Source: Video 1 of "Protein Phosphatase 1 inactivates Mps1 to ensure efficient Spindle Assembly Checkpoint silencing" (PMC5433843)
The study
The authors use cultured Drosophila S2 cells, RNAi depletion, mutant proteins and in vitro assays to ask how the Spindle Assembly Checkpoint, which delays anaphase until chromosomes are attached to spindle microtubules, is switched off, and what the phosphatase PP1-87B and the checkpoint kinase Mps1 do in this.

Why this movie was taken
It is the control, with no depletion named in its caption, for companion movies of cells depleted of PP1-87B alone or together with Mps1. The S2 cells express Mad1-EGFP (green; a checkpoint protein, expressed from the Mad1 promoter, whose kinetochore levels the authors measure) and mCherry-α-Tubulin (red; microtubules). Single panel, spinning disk confocal, each frame a maximum intensity projection, one every 60 s. The printed clock runs from -9 to 72 min; 0 is nuclear envelope breakdown. Parts of other cells are visible at the edges. No scale bar is seen in the two frames checked.

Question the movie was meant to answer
Where is Mad1 over the course of mitosis in a control cell, how does its signal change, and how long does mitosis take?

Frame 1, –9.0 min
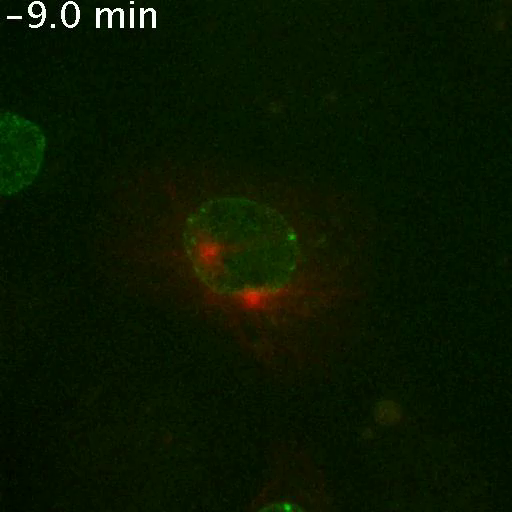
The spindle assembly checkpoint makes a dividing cell wait: kinetochores that lack microtubules recruit Mad1, which carries Mad2 and converts it into the form that helps inhibit the anaphase-promoting complex. As microtubules attach, Mad1 normally leaves the kinetochores, inhibition fades, and cyclin B and securin are destroyed. Work in flies and other systems shows that Mps1 phosphorylation promotes checkpoint protein recruitment, while PP1 opposes it. This control cell will show the normal sequence and timing against which loss of PP1-87B can be judged.

Nine minutes before envelope breakdown, the cell is in prophase. Its nucleus still excludes most tubulin, and Mad1-EGFP traces a thin, dotted nuclear rim with a weaker haze inside, as expected from Mad1's known interphase docking at nuclear pores through Megator/Tpr. Two separate centrosomes already nucleate asters against the nucleus; the one that appears inside the rim probably sits above or below it, or in a dent, because this is a projection. No spindle exists yet. One brighter Mad1 spot at the rim could be a pore-associated cluster or an early kinetochore; this frame cannot decide. The neighbouring nucleus at the edge, filled with more Mad1 signal, is probably in interphase.

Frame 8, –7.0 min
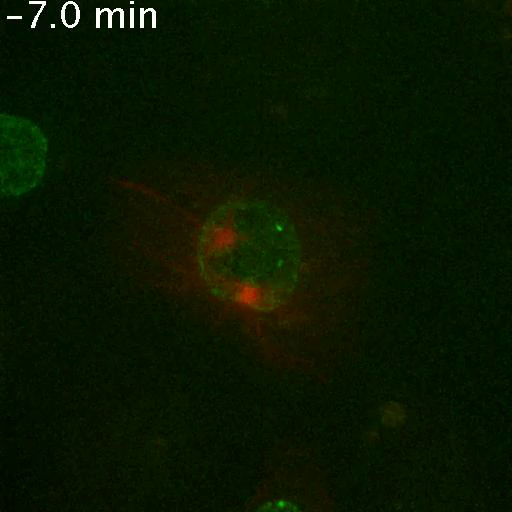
The cell is still in prophase with a closed nucleus: the Mad1-EGFP rim is unbroken and soluble tubulin remains largely excluded. The nucleus is being reshaped, becoming narrower and bulging past the lower centrosome, so both asters now overlap its outline. Microtubule forces are a likely cause, with envelope-bound dynein, which tethers centrosomes to nuclei in other cells, a candidate; rolling of the nucleus could also contribute. The asters stay about equally far apart, so the centrosomes show no clear further separation, although long microtubules now reach into the cytoplasm.

Two compact Mad1 foci, near the rim a minute ago, now lie inside the outline while the rest of the rim looks smoother. This makes early kinetochores more plausible, but pore clusters on the upper or lower envelope would project the same way. Later Drosophila work shows that Mps1 phosphorylates Megator to free Mad1 from pores for kinetochore loading; that handover may be starting, but most visible Mad1 remains nuclear and rim-associated.

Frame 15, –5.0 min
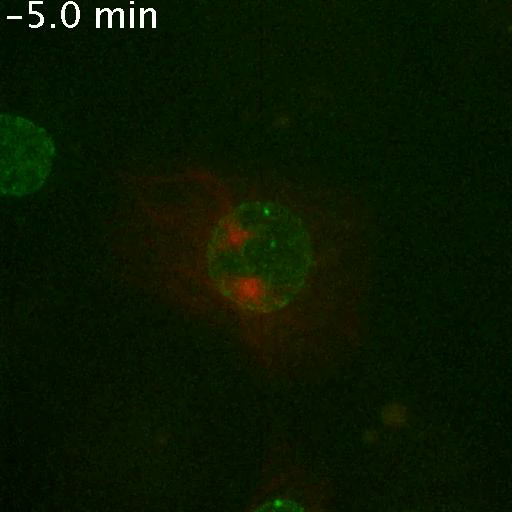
The cell remains in prophase: its envelope still keeps most soluble tubulin out, and Mad1-EGFP still marks a continuous rim. The nucleus has rounded up again, so the earlier bulge was a passing deformation rather than lasting reshaping. The two Mad1 foci crossed the nuclear outline together, keeping nearly the same spacing. This fits the nucleus or its chromatin rolling as a unit, probably driven by microtubules and motors on the envelope, better than two independently moving particles.

Shared movement does not settle whether the foci are kinetochores or pore clusters, since rolling would carry both. S2 cells have many more chromosomes than two, and the partly visible nucleus below, of unknown stage, carries a similar focus, so my earlier lean toward early kinetochores was too strong. General kinetochore loading of Mad1 is not visible yet.

Both asters lie over the nucleus, no farther apart than before and perhaps slightly closer, so this cell is approaching envelope breakdown with its centrosomes far from opposite each other.

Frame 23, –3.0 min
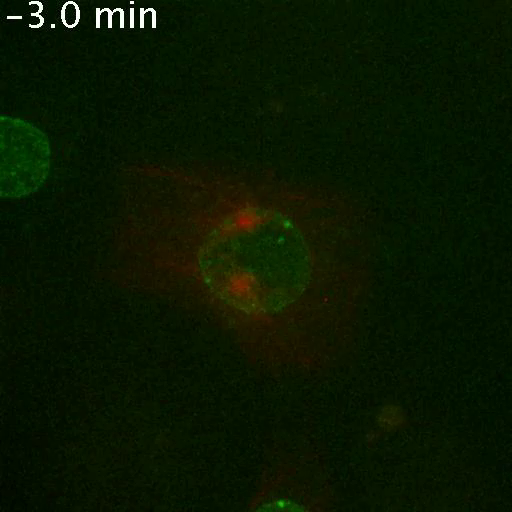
The cell remains in prophase, its envelope still a working barrier three minutes before breakdown: Mad1-EGFP marks the rim and a nuclear haze, while the part of the nucleus away from the asters stays dark for tubulin. Tubulin is stronger around the asters within the outline, probably because they sit over the nucleus or in dents, not because the envelope has opened.

The upper aster has moved to the nuclear edge, leaving the pair slightly farther apart. The centrosomes remain on one side of the nucleus, so most of their separation must still come.

The two bright Mad1 foci shifted the same way around the nucleus, but their projected spacing has roughly halved. Rolling could foreshorten it as the outer focus reaches the rim; independent movement now also fits, so my case for rolling as a unit is weaker. A smaller focus has become clearer on the opposite rim. With so few foci, widespread kinetochore loading is still not evident.

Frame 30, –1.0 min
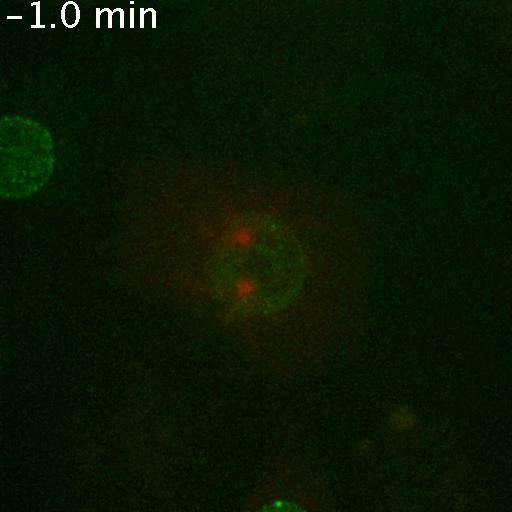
The cell loses its nuclear barrier before Mad1 leaves the pores. At –3 min the part of the nucleus away from the asters held only about a third of the cytoplasmic tubulin signal. By –2 min it matches the cytoplasm, although Mad1-EGFP still traces a clear rim. By –1 min that rim has softened into a dim, hazy disc. Soluble tubulin therefore enters while much of the envelope is still in place, which fits the semi-closed mitosis of S2 cells: openings form near the poles while the rest stays continuous, and pores come apart at mitotic onset [PMC6003134]. Mad1 is then probably released from Megator/Tpr. Slight defocus may exaggerate the blur, but the neighbouring nucleus keeps its brightness, so most of this cell's loss looks real.

The paired Mad1 foci drew closer, then faded to one weak spot. That suits pore clusters dispersing better than kinetochores steadily gaining Mad1, and no general kinetochore loading is visible yet.

The asters have become compact and their long cytoplasmic microtubules have faded, as expected if mitotic kinases shorten microtubule lifetimes. The centrosomes moved slightly closer in projection, so the earlier small separation was not sustained; spindle bipolarity must come largely after breakdown.

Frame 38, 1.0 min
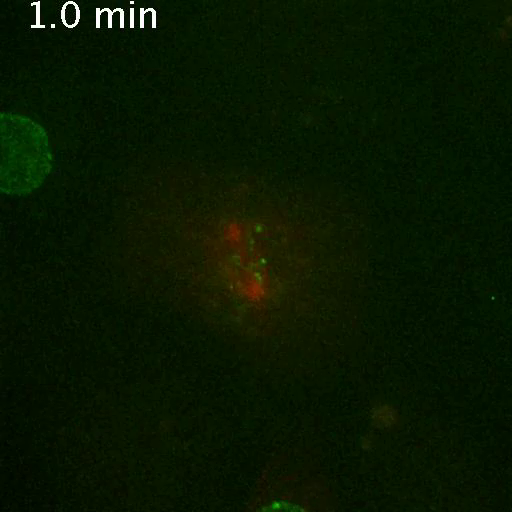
The cell has broken down its nuclear envelope and is switching Mad1 from pores to kinetochores. Within a minute the Mad1-EGFP disc lost its outline, leaving faint haze and oblique streaks beside the lower aster; a minute later several sharp Mad1 foci stand out. Their number and timing fit unattached kinetochores loading Mad1, which would arm kinetochore-based checkpoint signalling, although without a kinetochore marker some could be pore remnants or Mad1 particles on microtubules. Unequal brightness suggests uneven loading or attachment.

Microtubules now enter the former nuclear space, and tubulin bridges the two asters. The foci lie between and beside the asters, while the far side of the old nucleus is empty. Chromosomes have probably been drawn in by early microtubule capture and dynein at kinetochores, though they are unlabelled.

The centrosomes are slightly farther apart, so a short bipolar array may be starting; nothing yet shows chromosomes aligned or Mad1 being removed by attachment.

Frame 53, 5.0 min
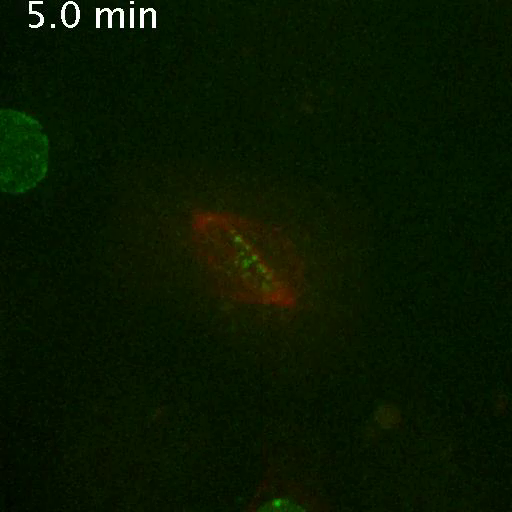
The cell is loading Mad1 onto many kinetochores while building a bipolar spindle, so the checkpoint should now be strongly engaged. About five bright, uneven Mad1-EGFP foci at 1 min became roughly a dozen to fifteen resolvable ones by 3 min. That number and their persistence inside the spindle make pore remnants, left open in my last note, unlikely for most of them.

The poles have moved to roughly twice their former spacing, and the spindle has turned as it lengthened into a spindle shape with bowed microtubule bundles. Kinesin-5 (Klp61F) sliding antiparallel microtubules probably drives this, perhaps helped by cortical dynein. A faint rounded tubulin haze also fills the spindle region. In S2 cells soluble tubulin gathers in the nuclear space once the envelope opens and stays there for about ten minutes; residual membranes have been proposed to confine it, though electron microscopy finds them discontinuous by late prometaphase [PMC6003134].

The foci, at first in two loose columns, run mostly along the pole-to-pole axis rather than across it, so no metaphase plate exists. Some Mad1 may be travelling poleward with dynein. The foci look slightly smaller at the end, too little to claim Mad1 removal.

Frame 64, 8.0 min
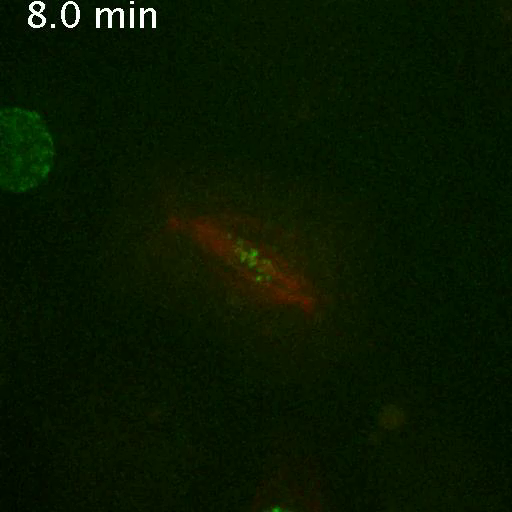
The cell is gathering its kinetochores toward the spindle middle while many still hold Mad1, so it is in prometaphase with the checkpoint probably still on. The Mad1-EGFP foci, strung along about half of the pole-to-pole axis at 5 min, occupy about a third of it by 8 min; the last ones near the lower pole are gone from there by then. Congression explains this best, probably through kinesins and growing kinetochore fibres, but polar kinetochores could instead have lost Mad1 on attaching. The central foci remain bright, so the slight shrinkage I noted earlier was not the start of general Mad1 removal. They still form no tight plate across the axis.

The centrosomes move apart by roughly a third, and the spindle turns slightly and narrows, with denser microtubule bundles between poles and foci. By 8 min the upper centrosome sits slightly outside the spindle body, so part of the added length is this loose tether rather than a longer body. Continued antiparallel sliding and bundling into kinetochore fibres are likely causes, though rolling about the long axis could also make the projected spindle narrower. Mad1 does not visibly accumulate at the poles, so any dynein-driven stripping is too weak to see here.

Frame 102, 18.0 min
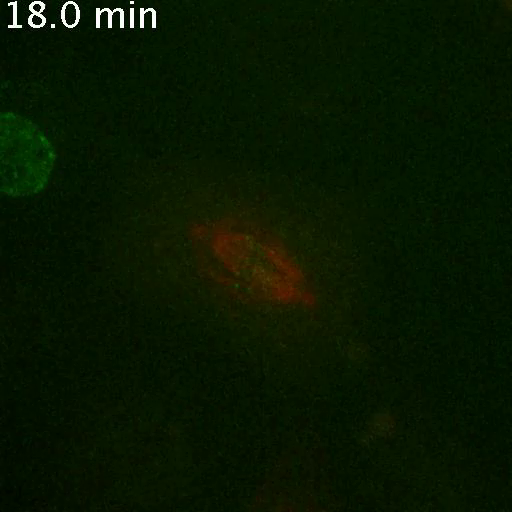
The cell is silencing its checkpoint kinetochore by kinetochore. At 8 min the central Mad1-EGFP foci were bright; by 14 to 16 min they are dim and spread more across the spindle, and by 18 min only faint specks remain. The neighbouring nucleus stays bright, so bleaching does not explain the loss. Stable attachment probably lets dynein strip Mad1 while PP1 reverses the Mps1 phosphorylation that recruits it, though neither is visible here.

One pair of foci, perhaps the sister kinetochores of a poorly attached chromosome, separates from the cluster by 9 min, moves beside the lower pole and stays bright through 16 min while the others fade. So the congression I described at 8 min was neither complete nor one-way. By 18 min the pair has left the pole; a weak pair nearer the equator could be the same chromosome, now attaching.

The spindle has become shorter and broader, as expected when chromosomes spread across its middle. This looks like near-metaphase; no anaphase separation is visible.

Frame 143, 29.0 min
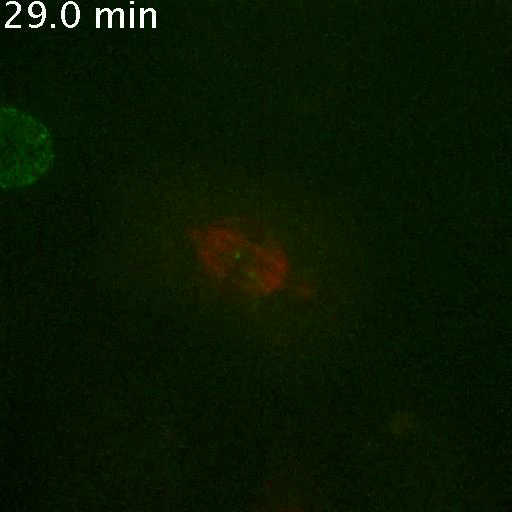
The cell is holding in metaphase: most kinetochores have given up Mad1, yet chromosome separation has not begun 29 min after breakdown. From 20 min the spindle shows two tubulin-rich halves flanking a darker middle, probably where chromosomes displace microtubules. Faint Mad1-EGFP haze and flickering specks across this zone through 28 min fit residual protein on aligned kinetochores. This supports my near-metaphase reading.

The checkpoint may still be weakly active. At 29 min one Mad1 focus stands out near the middle, about twice as strong as the specks before it but only about half as bright as the best prometaphase foci; a dimmer, broader patch lies nearby. A kinetochore may have lost its attachment, perhaps through Aurora B error correction, and reloaded Mad1; a late-attaching chromosome turning into view is also possible. In other cells even one unattached kinetochore can delay anaphase, but cyclin B destruction also takes time after silencing.

The spindle body becomes shorter and rounder, while a small tubulin spot sits apart from its lower end, probably a centrosome loosely tethered to focused kinetochore fibres, as S2 spindles often show.

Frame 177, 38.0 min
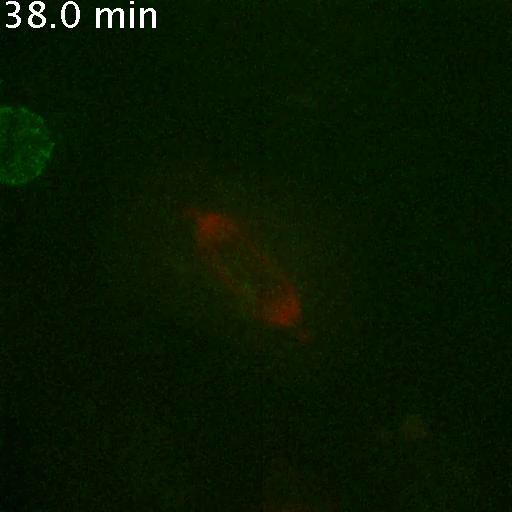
The cell has entered anaphase, between about 36 and 38 min after envelope breakdown. The distinct Mad1 focus from 29 min is still clear at 30 min, dim at 31 and gone by 32 min, so the last kinetochore-like focus disappeared about 4 to 6 min before separation. That order fits a late kinetochore becoming attached, then cyclin B and securin being destroyed until separase can cut cohesin, though none of these is imaged.

The spindle held its length, only turning and narrowing, until about 36 min; in the next two minutes it lengthened by roughly a third. Tubulin now caps the two poles, joined by thin bundles around a darker interior. Shortening kinetochore fibres would concentrate tubulin there, while kinesin-5 sliding of overlapping microtubules probably drives the elongation; in S2 cells poleward flux is only partly suppressed at this stage, and chromosome-to-pole movement usually runs alongside elongation [PMC3080273]. Chromosomes are unlabelled, so their separation is inferred.

Mad1 has not left the spindle entirely. The broader patch seen beside the late focus stays just below the spindle middle from 32 min into anaphase, weak and wider than a kinetochore focus. It does not split toward the poles. No bright kinetochore-like foci return despite the loss of sister tension.

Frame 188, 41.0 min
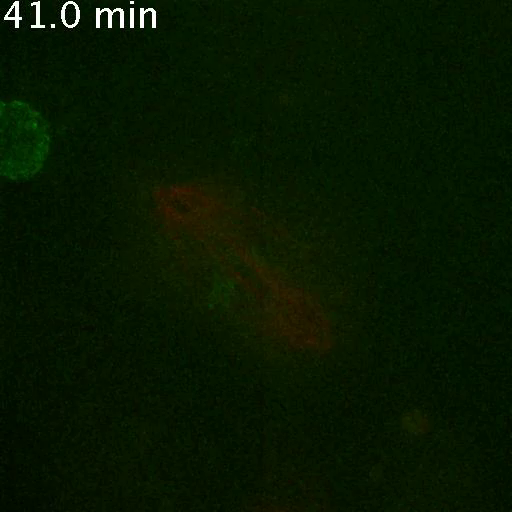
The cell is carrying anaphase through to its end: the spindle lengthens by another third in three minutes, so most of the elongation comes after the onset I placed at 36 to 38 min. Antiparallel sliding probably continues to push the poles apart. The dense tubulin caps fade by roughly half and spread over the same interval, as expected if kinetochore fibres finish shortening, too quickly for bleaching to be the main cause. By 40 to 41 min a dark pocket opens near the upper pole, probably daughter chromatin excluding tubulin. By 41 min the bundles between the poles draw into a narrower waist, which suggests a central spindle forming, though no furrow can be made out.

Mad1 has not returned to kinetochore-like foci or formed rims at the poles, so pores have not visibly taken it back. Instead, the broad Mad1 patch that sat inside the metaphase and early anaphase spindle ends up beside it: between 38 and 41 min it moves outward a little while the bundles draw together, leaving it outside them. It moves with neither pole. Its breadth and displacement from the bundles make a lagging kinetochore unlikely, though not excluded. Leftover material pushed out of the spindle, such as a Mad1 aggregate or envelope remnants with bound pore proteins, is a guess; in S2 cells lamin-rich speckles do persist through anaphase and telophase [PMC6003134].

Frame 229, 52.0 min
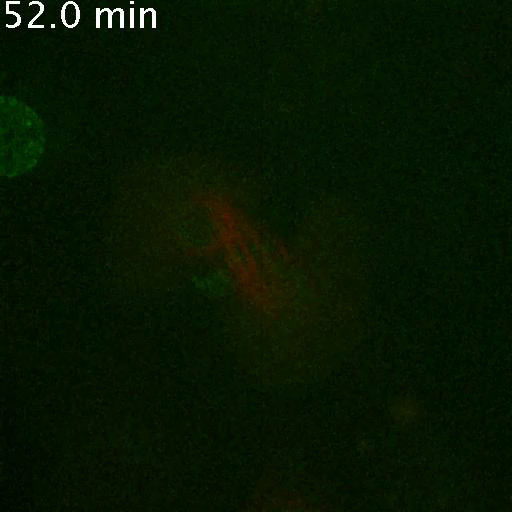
The cell is in telophase, and the microtubules left between the poles are first gathered, then rearranged. By 42 to 44 min the loose anaphase bundles are one dominant, thin, bowed, tubulin-rich strand, as expected if PRC1/Feo and centralspindlin crosslink overlapping microtubules while a furrow squeezes them. Elongation has ended. From 46 to 52 min the strand shortens by roughly a third and broadens into several splayed bundles, so no compact midbody has formed. Rolling of a flat array from edge-on to face-on could explain the splaying, while a relaxing furrow is possible. The cytoplasmic haze now shows two lobes with indentations near the bundles, which suggests cleavage without showing that it is complete.

By 52 min a rounded, tubulin-poor pocket lies against the upper end of the bundles, probably a re-forming daughter nucleus. Its faint Mad1-EGFP haze may be early reimport, but no pore rim is clear; in S2 cells pores reassemble around late anaphase and telophase chromatin [PMC6003134].

The Mad1 patch stays beside the midzone instead of joining a nucleus. From about 45 min a fainter Mad1 band continues from it across the bundles, so together they span the division plane. Material gathered where the furrow forms fits this better than a single chromosome, but an aggregate, or membrane with bound envelope proteins, remains equally possible. No kinetochore-like foci return.

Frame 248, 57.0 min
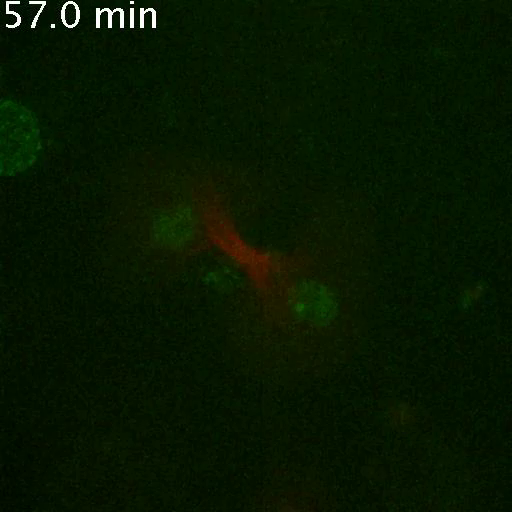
The cell has rebuilt two daughter nuclei with working import, and both are recovering Mad1. The lower nucleus, not discernible at 52 min, appears with a Mad1-EGFP focus at 53 min. By 54 min both nuclei are clear discs at opposite ends of the microtubule bundles, and they brighten through 57 min, about 20 min after anaphase onset. Mad1 probably enters through newly assembled pores; the signal still fills the nuclei more than it outlines them, so docking at Megator may lag behind import. The lone bright focus resembles those before mitosis and is no sign of renewed checkpoint signalling.

The splayed bundles gather again into one bowed, tubulin-rich bundle with a narrower waist, as expected if the furrow is tightening around crosslinked microtubules. The loosening at 52 min was therefore temporary or due to rolling. A compact midbody is not yet clear.

The Mad1 patch stays outside both nuclei and does not brighten with them, which argues against an importing micronucleus and keeps an aggregate plausible.

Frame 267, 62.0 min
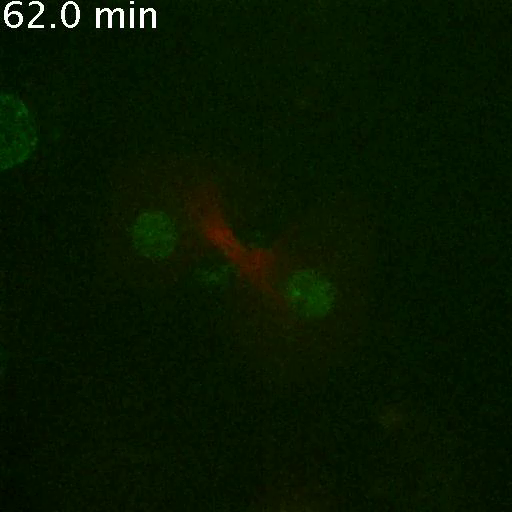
The daughter nuclei are maturing while cytokinesis progresses slowly. The upper nucleus changes from a hazy disc at 57 min to a round, sharply bounded one by 60 to 62 min, with Mad1-EGFP nearly matching its sister's. Continued import through new pores into a smoothed, sealed envelope would explain this, although movement into better focus could add to the sharpening. Mad1 still fills both nuclei rather than tracing the thin rim seen in prophase, so docking at Megator remains incomplete or unresolved. The lower nucleus keeps its focus, now near its bundle-facing edge.

The upper nucleus also shifts away from the microtubule bundle, while the lower one edges closer to it. The bundle narrows at its waist but stays splayed at its lower end and dims somewhat, as expected if midzone microtubules are being compacted and partly disassembled. There is still no compact midbody, and abscission is not visible.

The Mad1 patch beside the midzone holds its strength while the nuclei keep gaining Mad1, so it is neither feeding them visibly nor importing with them. The faint Mad1 band across the bundle, present since about 45 min, is still there. Material held at the furrow is possible, but its identity is unknown.

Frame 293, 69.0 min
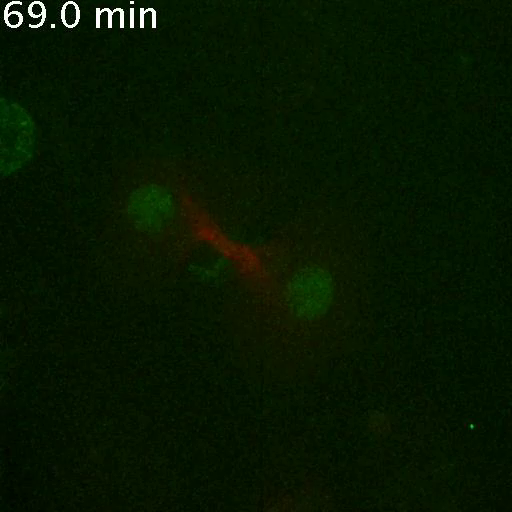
The cell is still finishing cytokinesis, slowly, with Mad1 held in its interphase compartment. The midzone microtubules are being consolidated: the splayed lower end of the bundle, still forked through about 66 min, draws in to leave one straighter, narrower bar by 68 to 69 min. Crosslinking of overlaps, loss of stray microtubules and furrow pressure could all contribute. The bar has no clear compact midbody and remains continuous, so abscission is not seen.

The upper nucleus drifts outward until it lies nearly in line with the bundle, which turns toward it, while the lower nucleus barely moves. The daughters are probably respreading or repositioning nuclei by microtubule forces, since spindle elongation ended long ago.

Both nuclei stay evenly filled with Mad1-EGFP without brightening much, so the fast phase of import appears over; a pore rim is still unresolved. The lower nucleus's focus stays distinct through 67 min, dims at 68 and cannot be told from the nuclear haze at 69 min, through dispersal or loss of focus. The irregular Mad1 patch beside the midzone persists, its identity still unknown.

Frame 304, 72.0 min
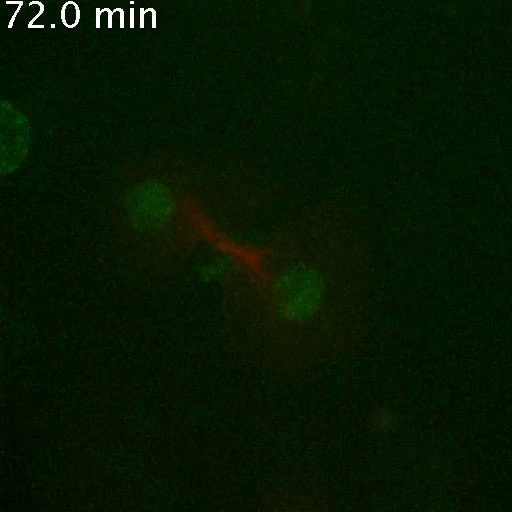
The cell ends the movie as two daughter nuclei still joined by midzone microtubules, so cytokinesis is late but abscission has not been seen. The bundle thins at its waist, as expected from continued compaction and loss of microtubules. Its lower end thickens and sends a faint extension toward the lower nucleus, so the straight bar at 69 min was not a settled state. That nucleus shifts slightly toward the bundle while the upper one stays in place, perhaps through microtubule-based positioning as the daughters respread.

Mad1-EGFP still fills both nuclei without a clear rim, whereas the neighbouring nucleus is brighter and more mottled. A weak spot reappears at 70 min where the lower nucleus had its focus, so at 69 min that focus had probably dimmed or slipped out of focus rather than dispersed. Full interphase docking probably takes longer than this recording. The patch beside the midzone persists, unidentified.

In this control cell, Mad1 moved from pores to kinetochores within minutes of breakdown, largely left by 18 min, and lost its last distinct focus by 32 min. Anaphase followed at 36 to 38 min, with Mad1 back in nuclei by 54 min.

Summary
The spindle assembly checkpoint delays anaphase while unattached kinetochores hold Mad1, which helps produce the inhibitor of the anaphase-promoting complex. In prophase (–9 to –3 min), Mad1-EGFP lined the nuclear envelope, as expected from pore docking, and two nearby asters lay on one side of the nucleus. Tubulin filled the nucleus by –2 min while the Mad1 rim was still clear; the rim softened by –1 min. Kinetochore-like foci appeared at 1 min and numbered about a dozen to fifteen by 3 to 5 min, while the poles separated and a bipolar spindle formed. Most foci gathered centrally by 8 min and faded by 18 min, probably through attachment, dynein stripping and PP1 activity, none imaged. A pair near one pole stayed bright through 16 min, and a distinct but weaker focus seen at 29 to 30 min was gone by 32 min. Spindle elongation marked anaphase at 36 to 38 min. Midzone microtubules were then bundled, and both daughter nuclei had regained Mad1 by 54 min. At 72 min the midzone bundle persisted, with abscission unseen.

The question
The movie answers this largely, but for one cell. Mad1 moves from the nuclear rim and interior (–9 to –1 min) to kinetochore-like foci (1 to 8 min), mostly disappears from them by 18 min, loses its last distinct focus by 32 min, and refills the daughter nuclei by 54 min without a clear rim by 72 min. Envelope breakdown to anaphase takes 36 to 38 min, and to two Mad1-filled nuclei about 54 min; cytokinesis is unfinished. A weak, broad Mad1 patch never leaves the division zone. Kinetochores and chromosomes are unlabelled, so foci identity and anaphase onset are inferred. The control alone cannot show what PP1-87B or Mps1 does.

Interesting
First, a few kinetochores may set the timing. A polar pair kept Mad1 while the others faded, and anaphase began only about 4 to 6 min after the last distinct focus vanished. The sequence is clear; causation is uncertain. In a companion cell with labelled cyclin B, most cyclin B was lost over about ten minutes before the spindle elongated, so here its destruction may already have started while the last, weak focus was present. Imaging Mad1 with a kinetochore marker and cyclin B, then laser-ablating the last Mad1-positive kinetochore, would test it.

Second, a broad Mad1 patch sits inside the spindle from about 31 min, ends up beside it by 41 min as the bundles draw together, and stays at the midzone to 72 min, outside both nuclei; from about 45 min a fainter band continues from it across the bundles. It could be an aggregate, or envelope proteins left outside the nuclei; lamin-rich speckles of unknown composition persist this way in S2 cells, although spindle membranes there show no pores [PMC6003134]. Its presence is fairly certain, its identity is not. Co-imaging Megator, lamin, a membrane marker and DNA, plus FRAP, would distinguish these.

Third, the barrier to tubulin fell about a minute before the Mad1 rim softened, and the centrosomes were still close together at breakdown, reaching about twice that spacing by 5 min. So microtubule proteins enter before pores release Mad1, and bipolarity comes late. I am fairly confident, though projection hides depth and this is one cell. Co-imaging a nuclear import reporter with a pore protein would test the first; three-dimensional tracking with Klp61F inhibition or dynein depletion, across many cells, would test the second.

